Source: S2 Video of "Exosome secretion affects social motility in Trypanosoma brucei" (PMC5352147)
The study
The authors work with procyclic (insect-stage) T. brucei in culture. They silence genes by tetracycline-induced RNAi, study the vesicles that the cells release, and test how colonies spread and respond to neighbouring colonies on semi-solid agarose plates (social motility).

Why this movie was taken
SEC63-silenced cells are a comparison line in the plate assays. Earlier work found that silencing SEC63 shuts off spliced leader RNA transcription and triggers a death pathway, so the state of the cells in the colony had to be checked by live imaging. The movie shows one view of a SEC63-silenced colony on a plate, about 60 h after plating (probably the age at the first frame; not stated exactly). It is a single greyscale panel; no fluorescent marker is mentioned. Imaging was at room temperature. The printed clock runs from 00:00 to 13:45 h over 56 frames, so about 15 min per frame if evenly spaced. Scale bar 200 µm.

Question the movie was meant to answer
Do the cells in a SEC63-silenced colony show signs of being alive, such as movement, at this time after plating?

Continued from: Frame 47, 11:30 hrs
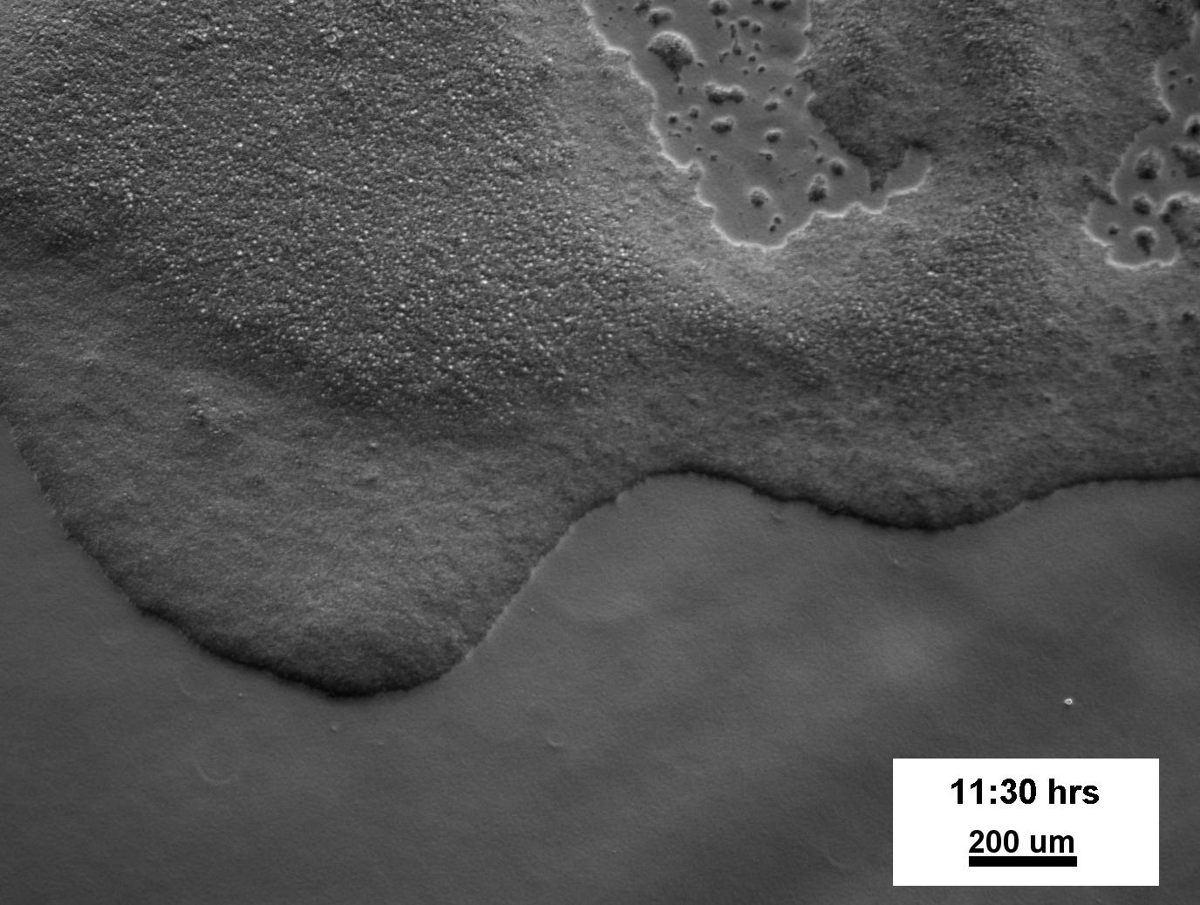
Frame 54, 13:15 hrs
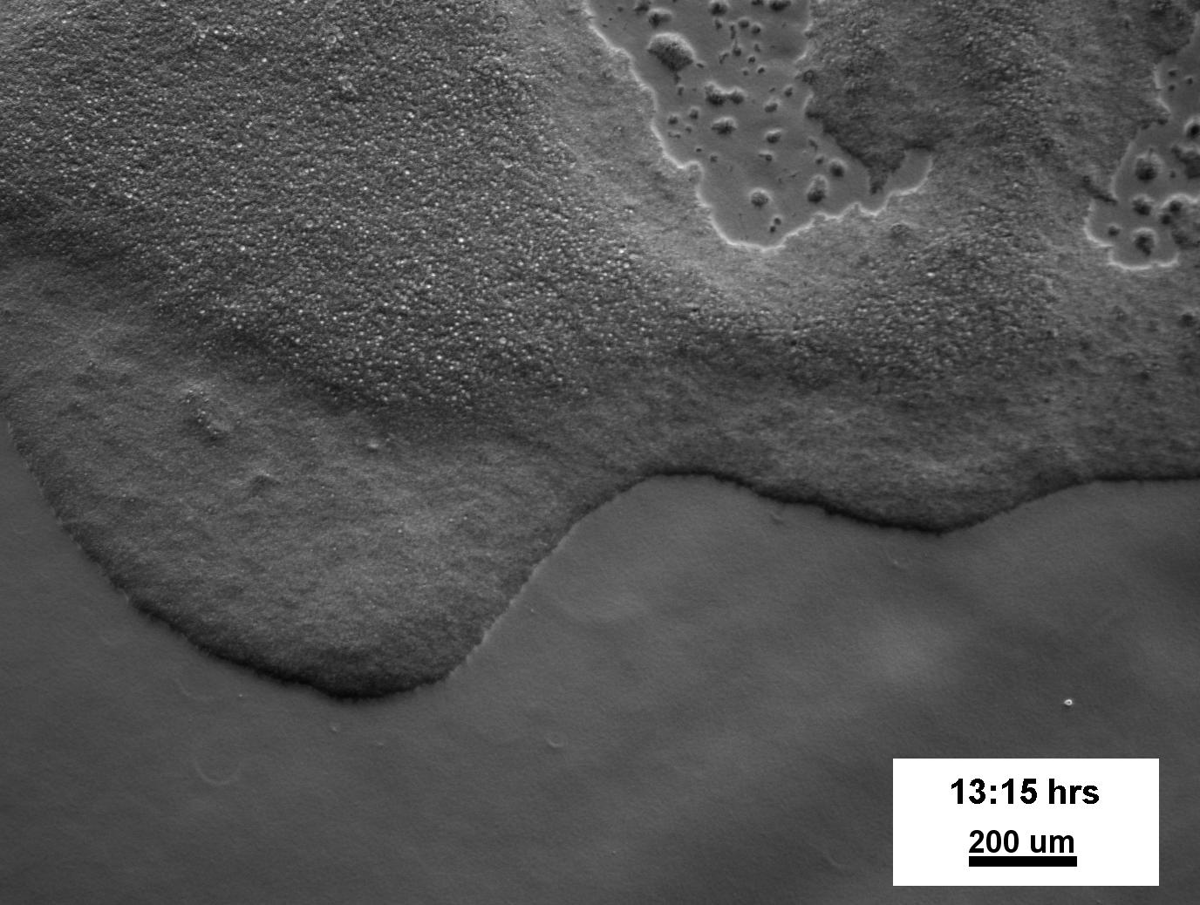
The cells in the lobe are still gathering and dispersing at 13:15, with no sign of activity running down: the fine pattern of lobe and interior is replaced between frames as thoroughly as in the first hour. Just rimward of the bright particle, a dark gathering stands out again at 12:00 and is gone by 12:30. Another in mid-lobe strengthens from 12:30 through 13:00 and is a distinct mound by 13:15, at the site that has gathered cells on and off since the start. The granular clump farther back gains a neighbour at 11:45–12:15 and then contracts, keeping its pale grains in place.

This repeated turnover at separate sites, on different schedules, probably reflects swimming cells collecting and leaving, since a field-wide drying or settling process would not readily reverse in this way. Local fluid changes at fixed irregularities remain possible, and single beating flagella are not resolved.

The merged pocket in the smaller clearing stays closed and the joined clumps stay joined, with no further filling. The outer rim has still moved less than a cell length against the debris: these cells are probably alive, yet not migrating outward together.

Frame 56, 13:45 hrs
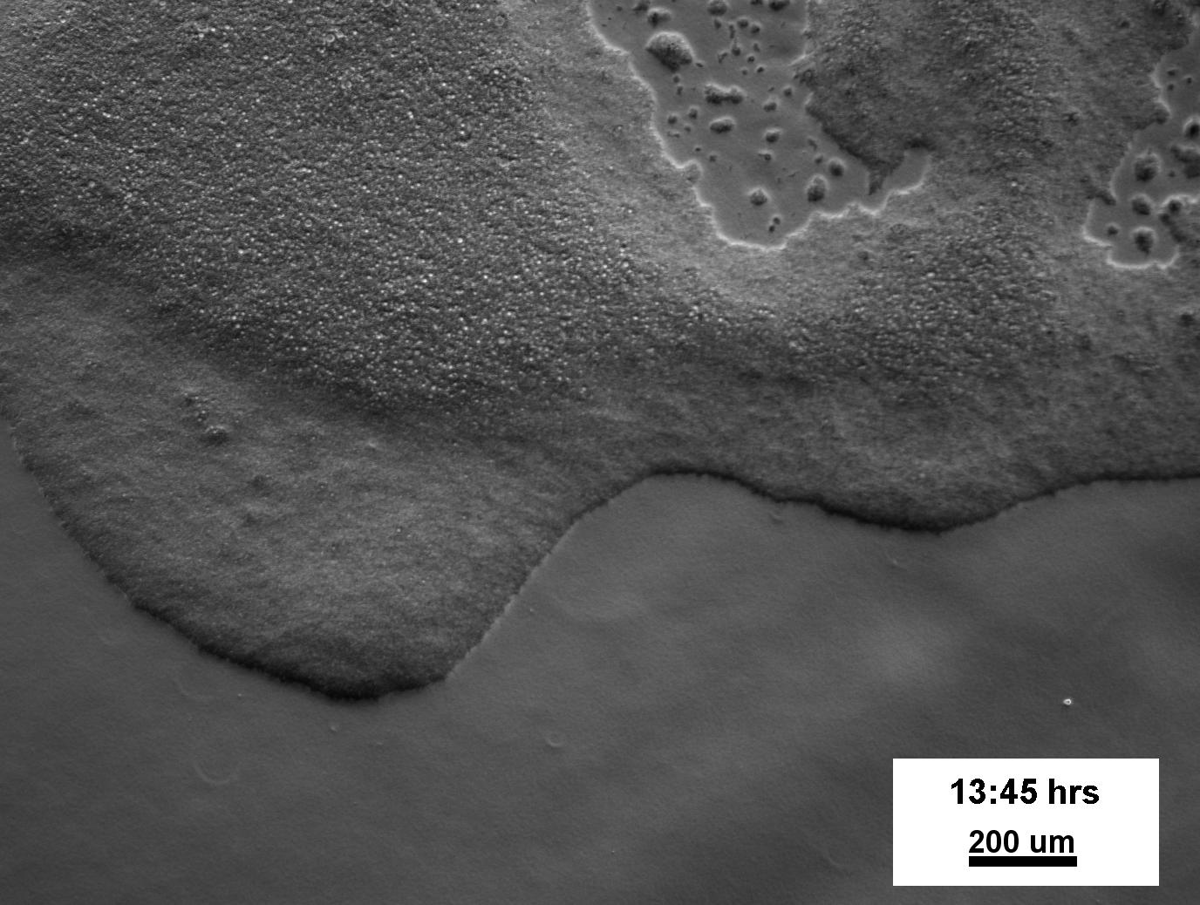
The cells are still redistributing within the lobe as the movie ends. The mid-lobe mound that was distinct at 13:15 has flattened by 13:30, and by 13:45 a dark spot is back at the same site, with another roughly 70 µm closer to the rim, also at a place used before. Cells probably swim in, crowd together and disperse within a quarter of an hour, and the return to the same sites points to local features that hold them. The granular clump keeps its pale grains while the contrast around them deepens, as expected if mobile cells pass a fixed aggregate.

Along most of its length the rim has not moved in nearly 14 hours. Only one side of the lobe's tip has crept forward, by about 13–18 µm, or roughly 1 µm per hour, so the colony neither spread in any useful sense nor collapsed. Continued reshuffling throughout lobe and interior suggests that many cells are alive with working flagella, despite the known lethal course of SEC63 loss. It cannot show that every cell is healthy, nor why advance has stalled, and fluid movement may add to what is seen.

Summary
Procyclic trypanosomes live here as a crowded colony in a thin fluid film on agarose, each swimming by its flagellum. Spreading needs directional motility, since trypanin-depleted cells that lack it form no projections (PMC2813273). Yet cells inside advancing projections swim in all directions, and their speed does not predict the projection's advance (PMC7987620). SEC63 loss shuts off spliced leader RNA, and death hallmarks appear in liquid culture after two to three days (PMC2809764), though existing flagella may work for a time.

At 00:00 the colony already had a broad lobe, so it had probably spread earlier. Over 13:45 h its rim stayed in place, except that one side of the lobe's tip crept about 13–18 µm. Meanwhile the fine pattern of the population, in lobe and interior alike, was almost wholly replaced between frames from start to end. Small gatherings formed and dispersed at a few fixed sites: they peaked near 03:30 and 04:45, stood in a row at 07:45–08:00, and a mound grew by 13:15 but flattened by 13:30. Faint bands came and went around 09:45. Inner cell masses merged at about 02:15–02:45 and 09:45–10:15. Flagellar swimming probably drove the reshuffling. The colony neither clearly spread nor collapsed.

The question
Yes, probably: the colony shows movement expected of living cells, but the movie answers the question only partly. The best evidence is the colony-wide reshuffling between any two frames, while clumps in the clearings and debris on the agarose hold still; it is as complete at 13:45 as in the first hour. Wild-type cells reshuffle at least as fully in the paper's S5 Video. The SmD1-silenced colony in S1 Video keeps most of its texture from one 15-minute frame to the next, so the turnover here is not simply an imaging effect. Reversible gatherings, as at 03:15–04:00 and 13:00–13:45, are weaker support because they recur at fixed sites.

Single cells and flagellar beats are not resolved, frames are about 15 minutes apart, and fluid-film changes could contribute. There is no viability marker or killed-colony control. The movie therefore suggests many active cells but cannot give the living fraction, or show that they are healthy.

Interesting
1. Gatherings recur at about four sites in the lobe over nearly 14 hours, sometimes after hours of absence, and a granular clump stays fixed behind the tip. Cells may collect at an aggregate or a surface irregularity. Confidence is high for the recurrence, low for the cause. Fast, high-magnification imaging of sparsely labelled cells, with film depth measured, would test it.

2. The outer rim stalls while inner masses merge: a clump is absorbed by 02:45, and between 09:45 and 10:15 the last of a narrowing pocket closes while two clumps in the larger clearing are bridged. The tip creeps at roughly 1 µm per hour, against about 90 µm per hour for the wild-type projection in S5 Video, a different plate and setting. Coalescing fluid films could explain the mergers, or cells may re-enter already conditioned surface more easily than fresh agarose. Confidence is high for the changes, low for the mechanism. Tracking labelled cells alongside inert beads at both edges would separate these.

3. Bright grains in the interior become brighter and more numerous from the start, beyond the small rise in contrast over the clearings. Some cells may be rounding, clumping or dying there. But the interior still reshuffles every 15 minutes, so it is not an inert mass, and film thinning or focus could add to the effect. Confidence is moderate for the change, low for the cause. Viability dye and morphology of cells sampled from both zones, compared with uninduced colonies, would test it.

